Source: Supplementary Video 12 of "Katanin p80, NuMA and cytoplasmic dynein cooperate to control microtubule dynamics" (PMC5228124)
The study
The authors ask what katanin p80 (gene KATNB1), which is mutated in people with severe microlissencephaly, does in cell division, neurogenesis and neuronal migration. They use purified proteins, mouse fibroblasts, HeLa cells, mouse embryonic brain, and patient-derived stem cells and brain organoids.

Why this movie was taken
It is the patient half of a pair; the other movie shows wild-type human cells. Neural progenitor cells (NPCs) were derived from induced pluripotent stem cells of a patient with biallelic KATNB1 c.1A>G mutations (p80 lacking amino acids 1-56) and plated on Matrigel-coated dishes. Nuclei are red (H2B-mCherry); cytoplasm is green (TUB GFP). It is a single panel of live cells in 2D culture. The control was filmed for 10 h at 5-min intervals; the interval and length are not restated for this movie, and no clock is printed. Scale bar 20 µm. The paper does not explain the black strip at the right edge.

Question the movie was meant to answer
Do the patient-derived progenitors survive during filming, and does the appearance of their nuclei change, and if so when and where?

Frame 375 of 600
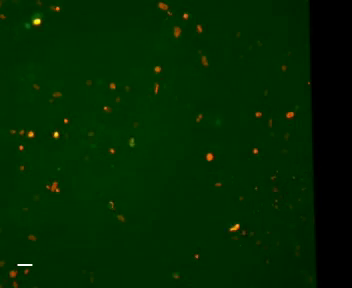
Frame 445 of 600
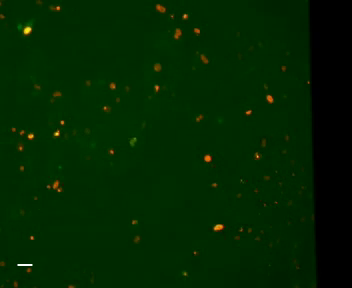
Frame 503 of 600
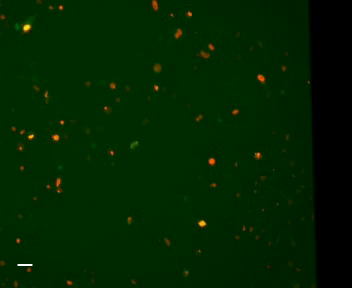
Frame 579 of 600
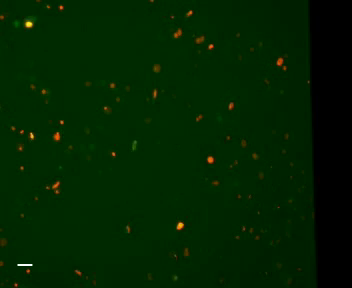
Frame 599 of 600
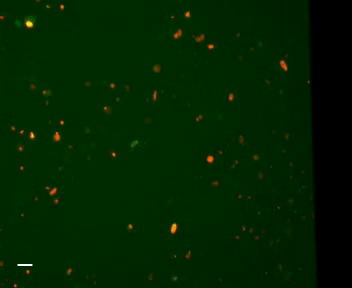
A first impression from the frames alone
Condensed chromatin forms a bar, then specks, then gives way to dim oval nuclei without clear H2B loss. Seen: a compact nucleus, nearly still for hours, brightens around frames 395-411, forms a narrow bar around 411-428, and becomes specks that last until about 513. By 530-579 two dim ovals and a small body occupy the place. The notes put summed H2B close to that of the cell plus the neighbour that merged with it. Known: apoptotic fragments do not normally re-form oval nuclei. Inference: this could be a long, disordered mitosis that ended in slippage or uneven segregation with a micronucleus-like body. That would fit a katanin/NuMA/dynein spindle defect and the prolonged prophase reported in patient cells. Alternatively, the neighbour engulfed or covered an apoptotic cell and then left. The neighbour probably supplies one oval, so the origin of the second is the key question.

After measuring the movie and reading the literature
One condensed nucleus with an unclear fate
In one patient-derived progenitor, a small bright nucleus tightens, stretches into a bar and turns lumpy as a neighbour moves over it, and about two hours later two smooth dim nuclei and a small bright body come apart; one is probably the neighbour, but the film cannot tell a faulty division from a dying cell lying over a healthy one.

What could not be tested comes first. No spindle, caspase or depth information exists, none of 10 plotted split candidates in the two NPC movies was a true division to calibrate against, and the H2B measurement failed its check. The cause of this event, seen in 1 cell of 1 patient movie, is therefore open.

The shapes are real. A small bright nucleus, compact and nearly still for over six hours, tightens at file frames 396-411, becomes a narrow bar at 421-446 and a lumpy mass until about 506. By 521-556 two smooth dim ovals and a brighter small body occupy the place. Images repeat about five times, so this lasts about 110 min at an inferred 5 min per image, which agrees with the caption's 4 h start of fragmentation.

A dim neighbour visibly moves onto the bright cell at 451-461 and probably leaves as one oval. Each oval has about the neighbour's full red signal, so they are unlikely to be its halves, and no in-plane nucleus is missing nearby. Oval 2 stays at the site and has the higher green/red ratio. I infer, at about 70%, that it came from the bright cell or lay hidden beneath it. Against this, the bright cell's ratio before condensing was close to the neighbour's, the cells overlap for an hour, and the local red sum rises 15-20% before falling.

Preserved H2B is not shown. Another nucleus that tightens at 133-203 loses 30-40% of its displayed red and regains it, because red saturates and black is clipped. Here the products sum to 12% or 25% less than the inputs, depending on the reference.

A dying cell over a live one fits slightly better than abnormal mitosis. In the same movie a mobile oval joins specks and leaves while specks persist, although that gives one oval, not two. Six hours of compact immobility, no visible anaphase and a body that wanders off all weaken a mitotic reading; the ordered tightening, bar and lumps support it. Nothing similar was noticed in the wild-type movie, not searched exhaustively.

The paper reads this movie only as apoptosis but shows delayed metaphase, asymmetric chromosomes and reversal of condensation in iPSCs of the same genotype. Recovery from apoptotic condensation is also in print. At most this adds one ambiguous progenitor to known behaviour; labelled, higher-resolution imaging would decide.

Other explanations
1. Dying compact cell lying over a live dim nucleus, its remnant carried off as the small body (~32%). For: hours of compactness, lumps, wandering body; 1 in-movie case of a mobile oval visiting specks, which persist; cells often overlap and part. Against: no dim nucleus is seen entering the bright cell (every unique frame 3-198; only every 13th file frame from 1 to 391), so it would have been hidden from the start or out of focus; the in-movie case gives one oval, not two.
2. Third cell from another plane, or compression artefact (~15%). For: mobile nuclei can cross ~10 px in 10 min; heavy compression; box sum rises at 511-531, though by less than one oval. Against: no in-plane donor missing; the stages persist over many unique frames.
3. Ordinary or delayed division, ovals being sisters (~13%). For: nearly equal (1,766 and 1,651), together equal to the bright cell before contact. Against: two- to threefold different green/red; the neighbour would have to become the body, falling from ~1,500 to ~940 without red saturation (body peak ~90-98).
4. Partial apoptosis with recovery, or chromatin loss leaving a dim remnant (~12%). For: condensation and specks, then a dimmer smooth nucleus. Against: no caspase or membrane marker; a nearby fragmented nucleus (1 followed) remained as specks to the end.
5. Neighbour divided while overlapping (~3%): each oval has the neighbour's full sum.

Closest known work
Nearest, opened: PMC5228124 (source). Same mutation, reversal of chromosome condensation, delayed metaphase and asymmetric chromosomes, but in iPSCs with a tubulin label; its NPC movie is read only as apoptosis. Left as new: one ambiguous NPC with a similar-looking order of events, no spindle label, under an overlapping neighbour.
PMC6170572 (anastasis review, passages opened): reports reversal of nuclear condensation, coalescence of fragmented cells and micronuclei after recovery, once a death stimulus is removed and with caspase and mitochondrial tracking in cited work; no such test here. It qualifies the first reader's 'fragments do not re-form'.
PMC11527453 (CIT microcephaly, passages opened): binucleation, DNA damage, apoptosis; no such single-nucleus sequence in the passages read.
PMC9520339 (death or slippage after mitotic arrest) and PMC2851613 (micronuclei, live H2B-GFP): search abstracts only, not opened.
The earlier KATNB1 patient-cell paper (ref. 18) was not returned by the searches and not read.

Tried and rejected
In-plane third cell: no donor missing among objects above 550 units, frames 446-561. Both ovals from the neighbour: each has its full sum. Conserved H2B as proof: rejected; sums fall 30-40% on compaction in another cell and rise again, and the event's own box sum rises then falls. Normal-mitosis control: split-finder gave 24 hits (patient) and 29 (control), many duplicates; 0 of the 10 plotted was a division. Two-nucleus bleaching check spoiled late by other nuclei entering the boxes; earlier values 1,300-1,700 without clear trend. Green of the small body: inconsistent (green/red 0.01±0.06 in a check, 0.08-0.28), so not used.

